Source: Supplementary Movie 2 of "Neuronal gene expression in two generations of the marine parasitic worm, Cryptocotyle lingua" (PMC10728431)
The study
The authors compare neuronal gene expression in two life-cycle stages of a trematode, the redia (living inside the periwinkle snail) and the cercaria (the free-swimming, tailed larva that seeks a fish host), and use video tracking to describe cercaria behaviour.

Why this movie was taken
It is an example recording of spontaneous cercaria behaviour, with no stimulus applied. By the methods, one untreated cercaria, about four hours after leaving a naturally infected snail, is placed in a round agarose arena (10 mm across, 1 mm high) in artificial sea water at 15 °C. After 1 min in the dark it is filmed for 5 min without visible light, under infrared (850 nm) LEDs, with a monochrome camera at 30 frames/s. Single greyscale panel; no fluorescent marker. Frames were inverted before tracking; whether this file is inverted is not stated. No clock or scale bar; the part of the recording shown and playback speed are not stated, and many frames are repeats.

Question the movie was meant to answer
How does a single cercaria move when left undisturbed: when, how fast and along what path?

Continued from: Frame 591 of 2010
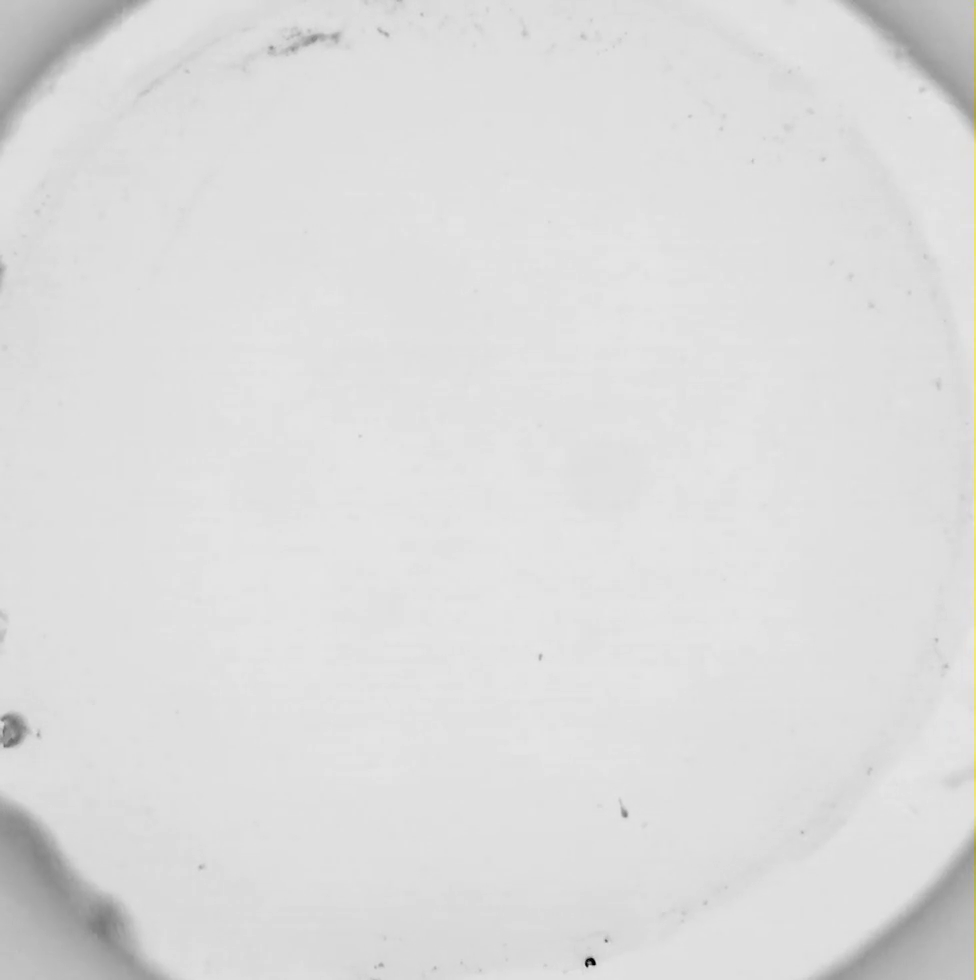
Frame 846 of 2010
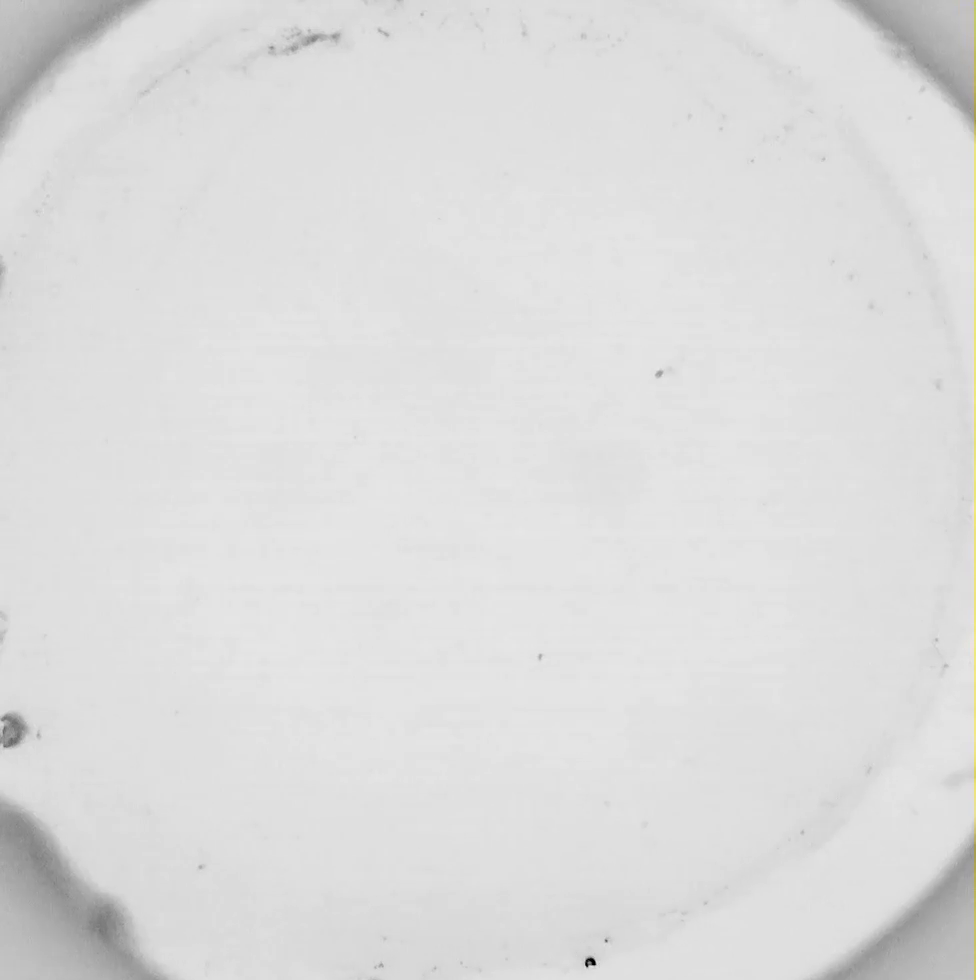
The cercaria leaves its long rest, swims, rests again and then starts a further burst, so its motor circuits have switched on twice with no deliberate stimulus. The first swim is short: it starts by frame 617, covers about 2.4 mm and ends by frame 645 in open water. The rest that follows lasts until frame 777, about 130 frames, somewhat less than the two before it, so the timing of restarts seems variable rather than fixed. During it the visible tail shortens until it can no longer be told from the end of the body, again as if the larva had turned so that its tail points along the line of view, though tail contraction is possible.

The next burst opens with some 24 frames of slow looping within about half a millimetre, before the larva straightens out and runs nearly 3 mm from about frame 805 to frame 846. The loop probably reflects strongly uneven strokes or body flexion at the start of the rhythm, and it sets a new heading. Neither restart goes toward the resting tail; both set off roughly across it. On the straight run the tail smear mostly falls behind the body, swept to either side, so the larva probably swims body-first.

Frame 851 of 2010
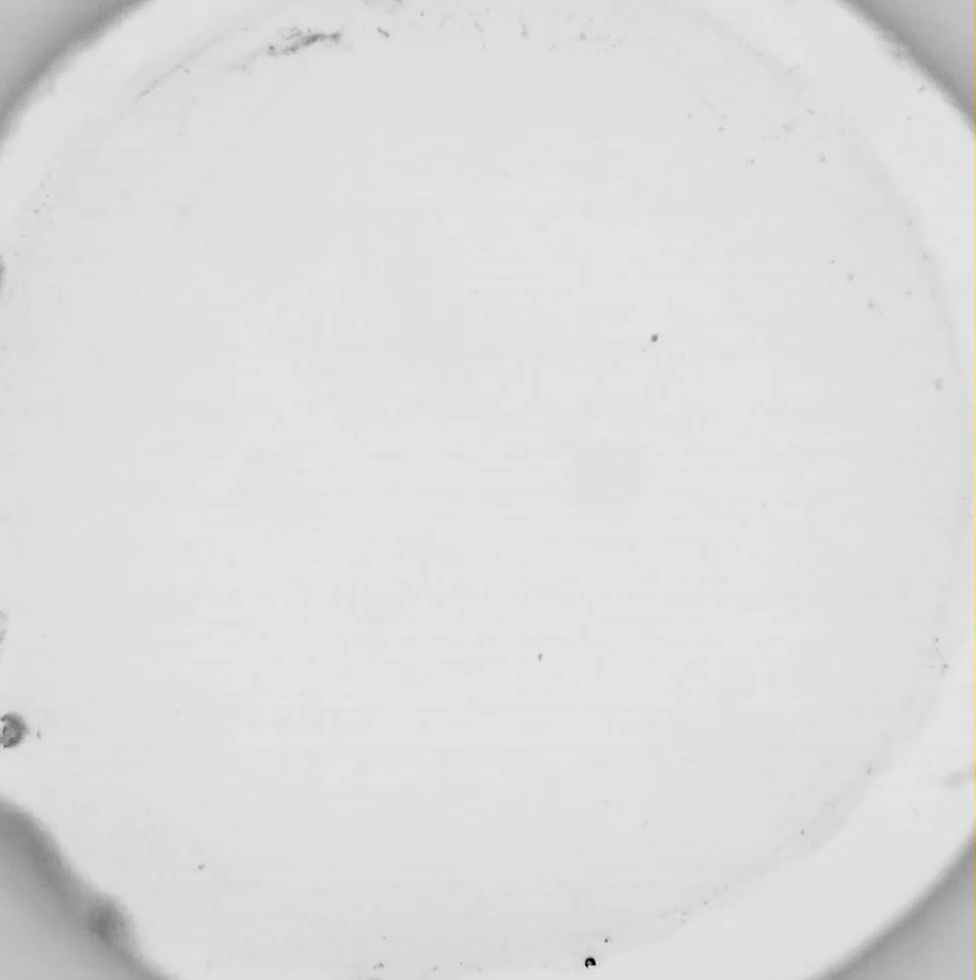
The cercaria is probably still in the swimming burst it was in at frame 846, with its motor circuits driving the tail. Its body moves about 0.35 mm further through open water, all between frames 846 and 847, then appears unchanged through frame 851. That hold is more likely repeated frames than a halt: the step matches the even pace of its straight runs, about 0.3 to 0.4 mm per four frames, and the tail remains a faint smear instead of the thin line seen at rest.

The smear now lies on nearly the opposite side of the body from frame 846, as a large tail stroke would produce. It falls behind the latest displacement, as on most of the straight run before it, which supports body-first swimming with the tail sweeping from side to side behind. Individual strokes remain unresolved at this frame rate.

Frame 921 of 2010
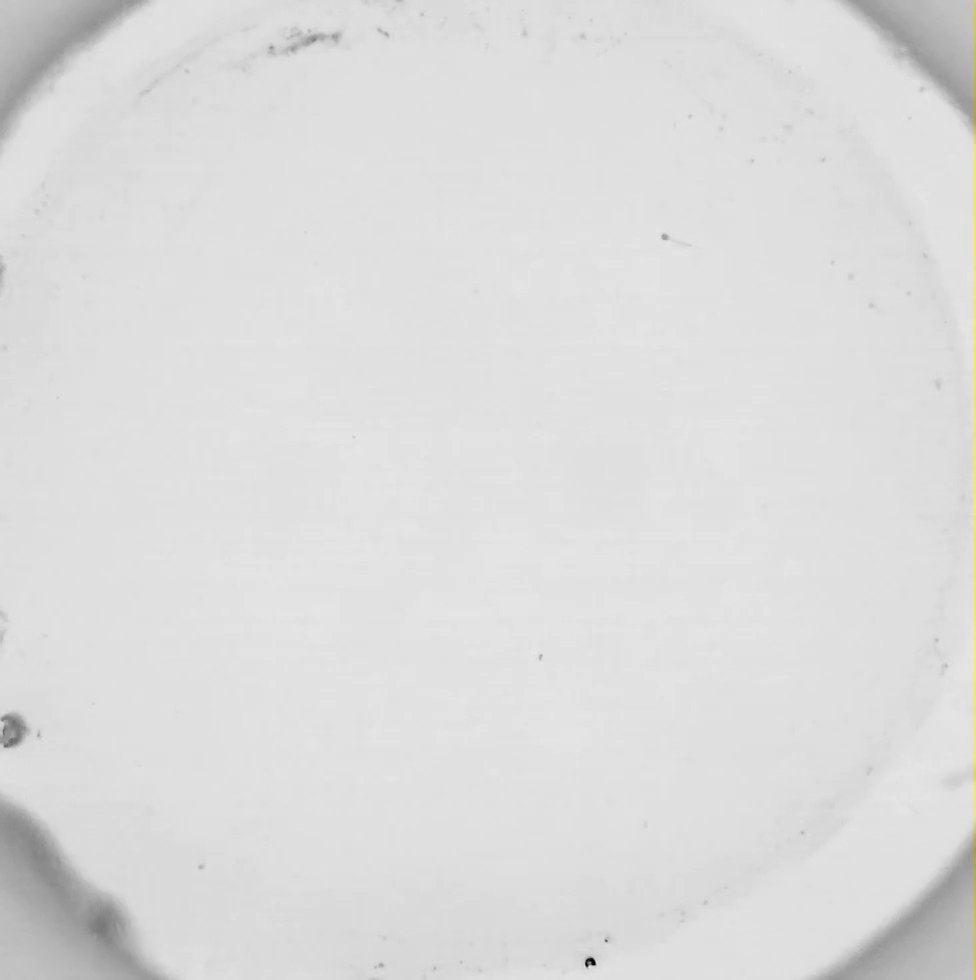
The cercaria finishes its swimming burst and enters another rest, the fourth in this record to begin in open water. It covers about 1 mm more by frame 863, supporting the reading that the hold before frame 851 was not the end of the burst, and then shows almost no displacement through frame 921. The tail smear has given way to a thin, nearly straight line, so the motor circuits have probably stopped driving rapid alternating contractions. Repeated stops well short of the wall favour an internal off-switch over contact.

This burst spans about 85 frames, from frame 781 to 865. Through frame 921 the tail remains plainly extended, without the marked shortening seen in the long second rest, so the tail is probably lying closer to horizontal. It lies to one side of and slightly behind the last displacement, as expected if the beat ended with the trailing tail swept outward.

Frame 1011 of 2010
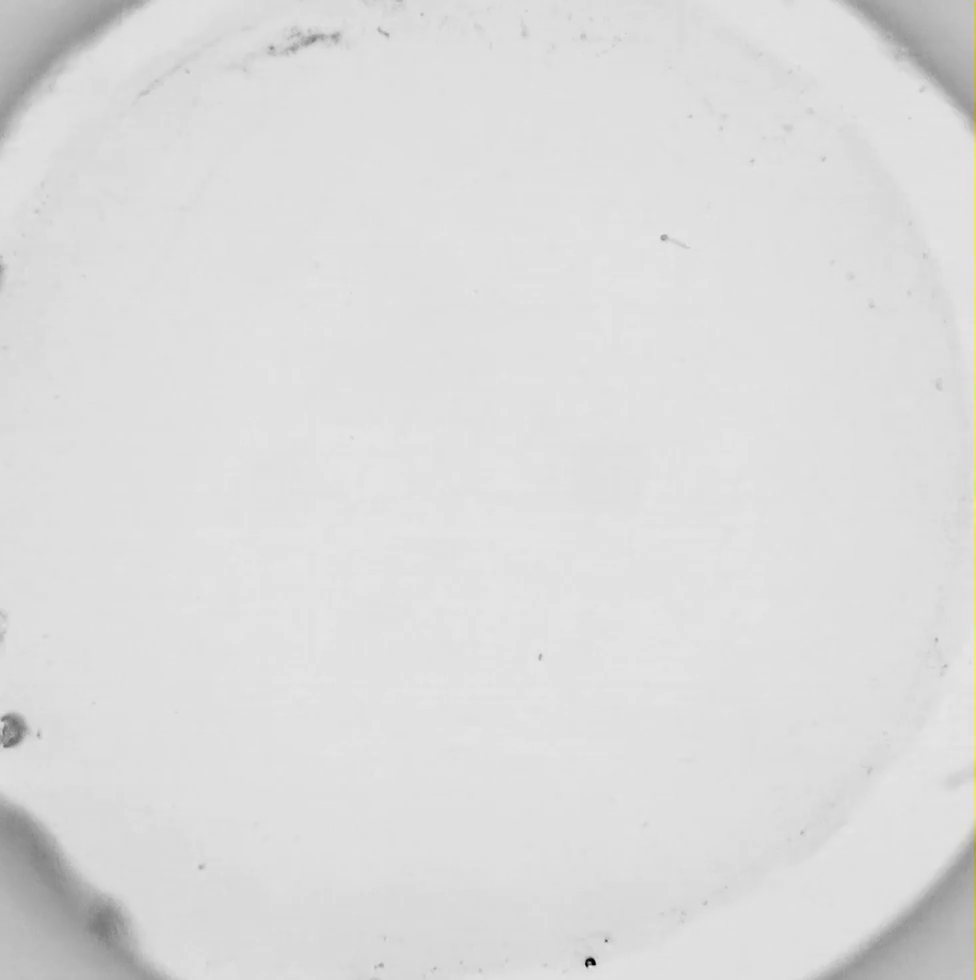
The cercaria stays at rest through frame 1011, roughly 150 frames after it stopped, so its swimming circuits have probably stayed off for about as long as in the earlier long rests. Its body creeps only about 0.01 mm, and the tail remains a distinct line instead of the smear of rapid beating.

The tail keeps its full length in this rest, unlike the second rest, in which it lost nearly half. Its outer part does become darker and thicker by frame 1011, and it turns only a degree or two. With length unchanged, tilting toward the line of view is unlikely to explain this. The finned tail may have rolled about its own long axis so that more of it is seen face-on, or its tip may have moved nearer the plane of focus; neither needs the swimming muscles. The larva therefore seems able to rest with its tail spread roughly level for a long time, so the shortening seen before is not an inevitable result of stopping.

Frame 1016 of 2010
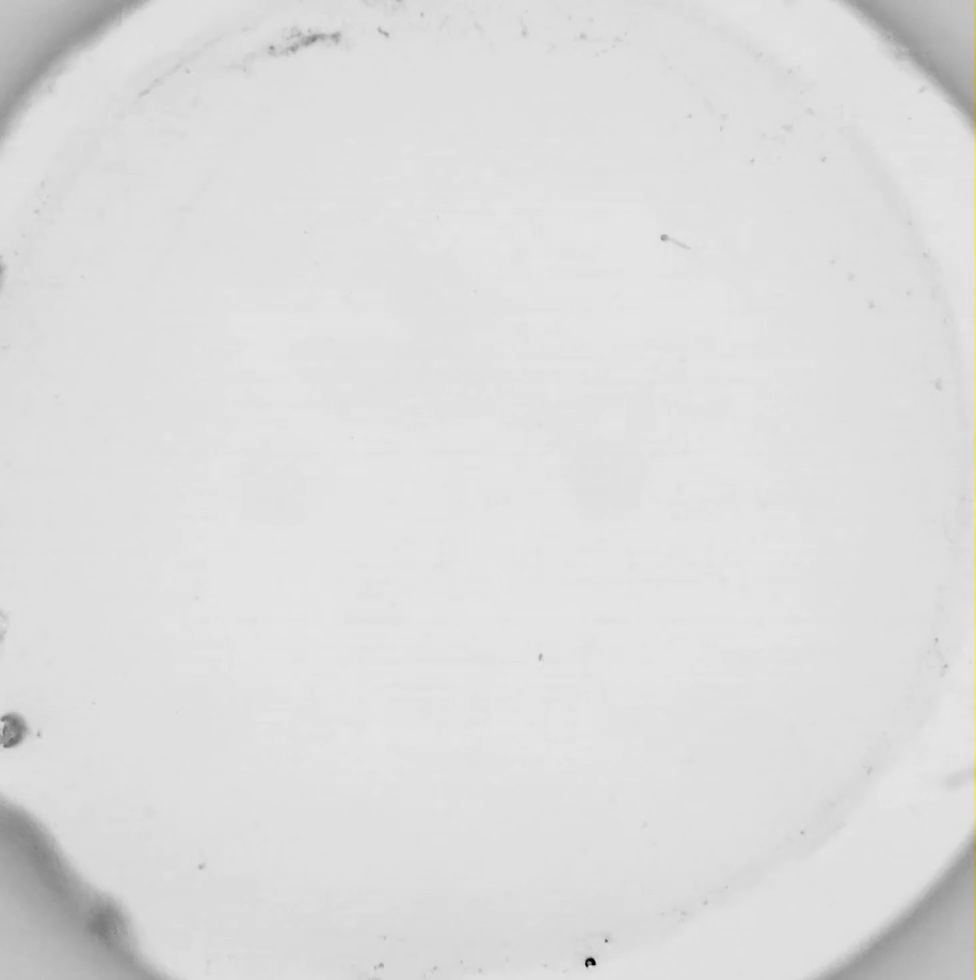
The cercaria is still resting at frame 1016: its body holds its place and its tail stays a distinct, nearly straight line at the same angle and full length, so its motor circuits are probably still not driving rhythmic beating. The rest has now lasted about 150 frames since the larva stopped by frame 863, close to the two long rests before it, although repeated frames keep this from being a reliable duration.

These five frames are too short a span to show any slow change of posture. The unchanged tail length extends the reading that this rest is being spent with the tail spread roughly level.

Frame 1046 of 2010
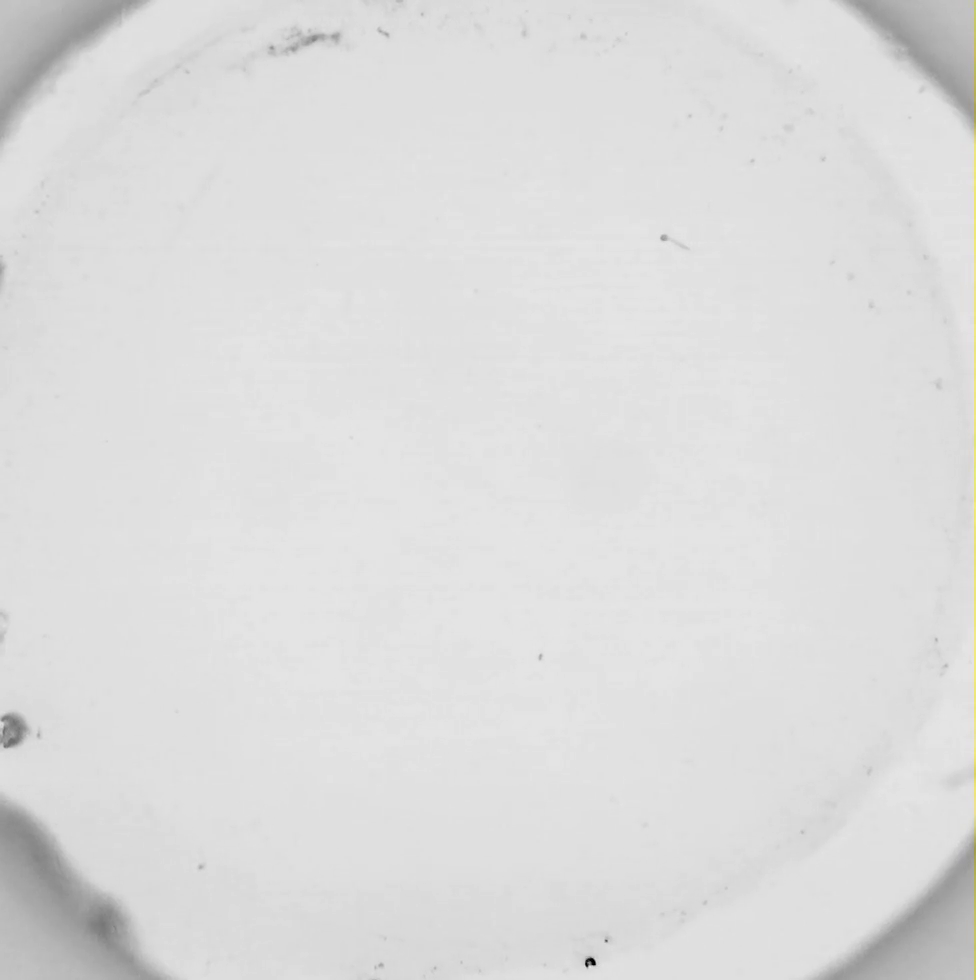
The cercaria stays at rest through frame 1046, and its swimming circuits probably remain off: its body has not measurably moved, and the tail is still a thin, nearly straight line at almost the same angle. This rest now spans about 180 frames since the larva stopped by frame 863, about as long as the two earlier long rests, although repeated frames still blur its true duration.

The tail still has the length it had when the larva stopped, so nothing here repeats the near-halving of the second rest or the vanishing tail of the third. Resting posture therefore varies between pauses. One possible reason is how the larva happens to be lying when the beat ends: a larva that stops with its tail level may settle that way, while one that stops tilted goes on turning as it sinks. Differences in tail muscle tone would look the same.

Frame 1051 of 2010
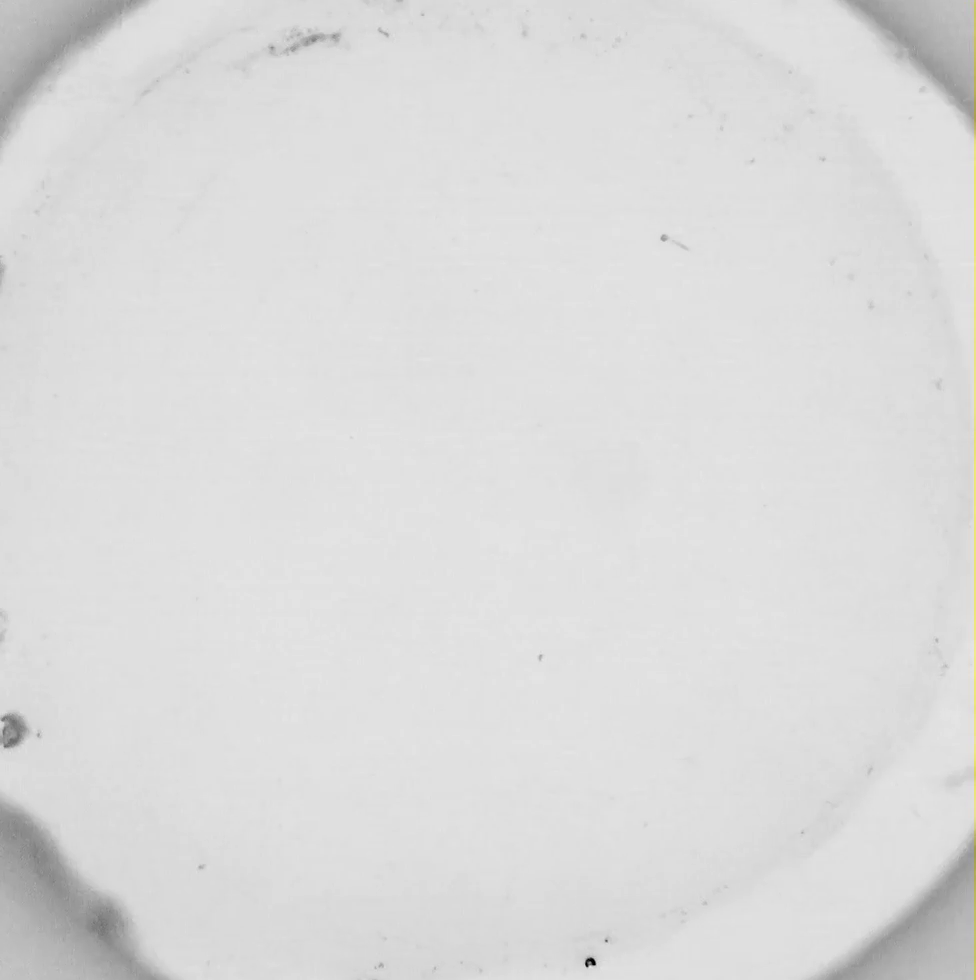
The cercaria is still resting at frame 1051. Its body has not measurably moved and its tail remains a thin, nearly straight line at the same angle and length, so its swimming circuits are probably still not driving rhythmic tail beating. The slight overall softening of contrast affects the stationary specks as well as the larva, so it does not indicate a change in tail posture or muscle tone.

The pause now spans nearly 190 frames since the larva stopped by frame 863, and nothing in the tail yet hints at a coming burst. That is not informative about how restarts are prepared, because any trigger would arise in central neurons that this view cannot report, and repeated frames could account for part of so short an interval.

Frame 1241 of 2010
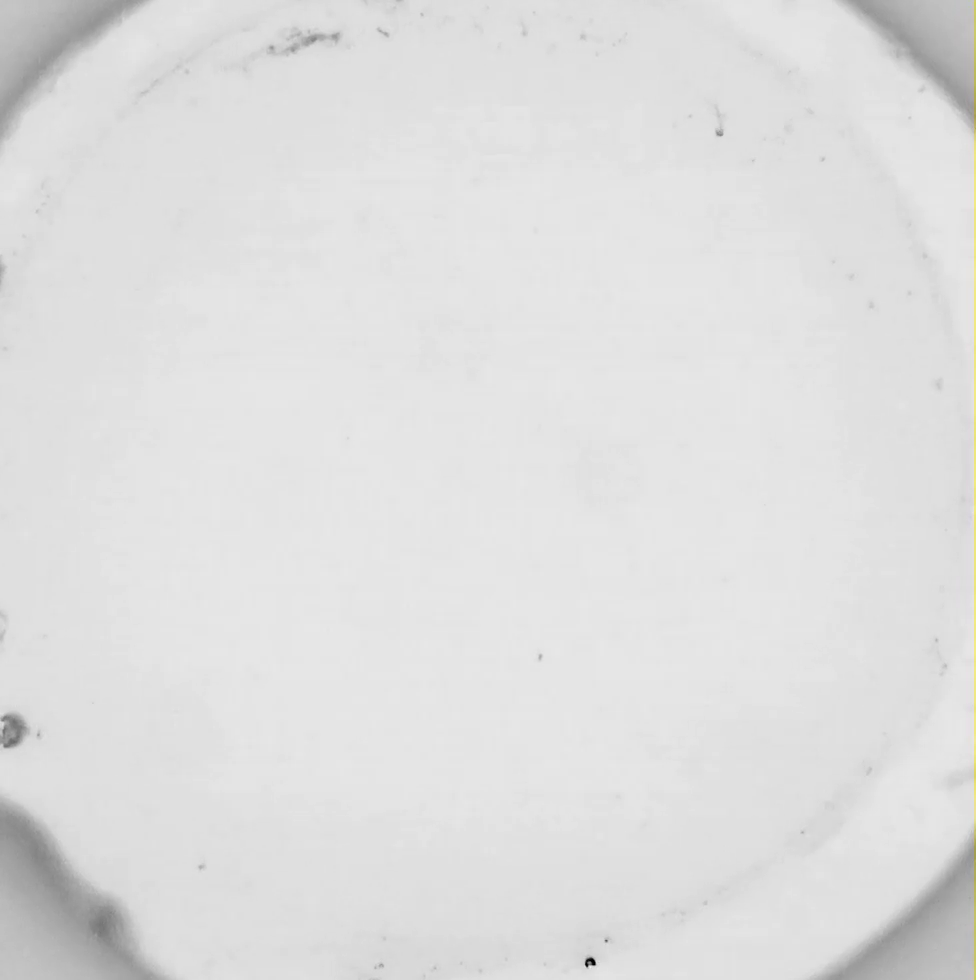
The cercaria stays at rest until about frame 1181, then restarts with no deliberate stimulus. At about 316 frames since it stopped, this is the longest pause in the record so far, though repeated frames inflate the count. It strengthens the case that the circuits timing restarts are variable. The tail keeps its length throughout but swings about 10 degrees and bends gently late in the rest, probably through passive settling or weak muscle tone.

The burst that follows is short and full of turns. The larva first moves about 0.65 mm directly away from where its tail lay, then swings back in a tight hook by frame 1201, swims toward the wall past frame 1209 and turns along it before stopping by about frame 1229. It covers about 3 mm of path for only a little over 1 mm of net travel. No thin tail is distinct while it swims, as expected during rapid beating; at frame 1229 the tail is a visible line again and the body stops moving, so the motor has probably switched off.

The start, straight away from the resting tail, fits body-first swimming, with the tail pushing from behind.

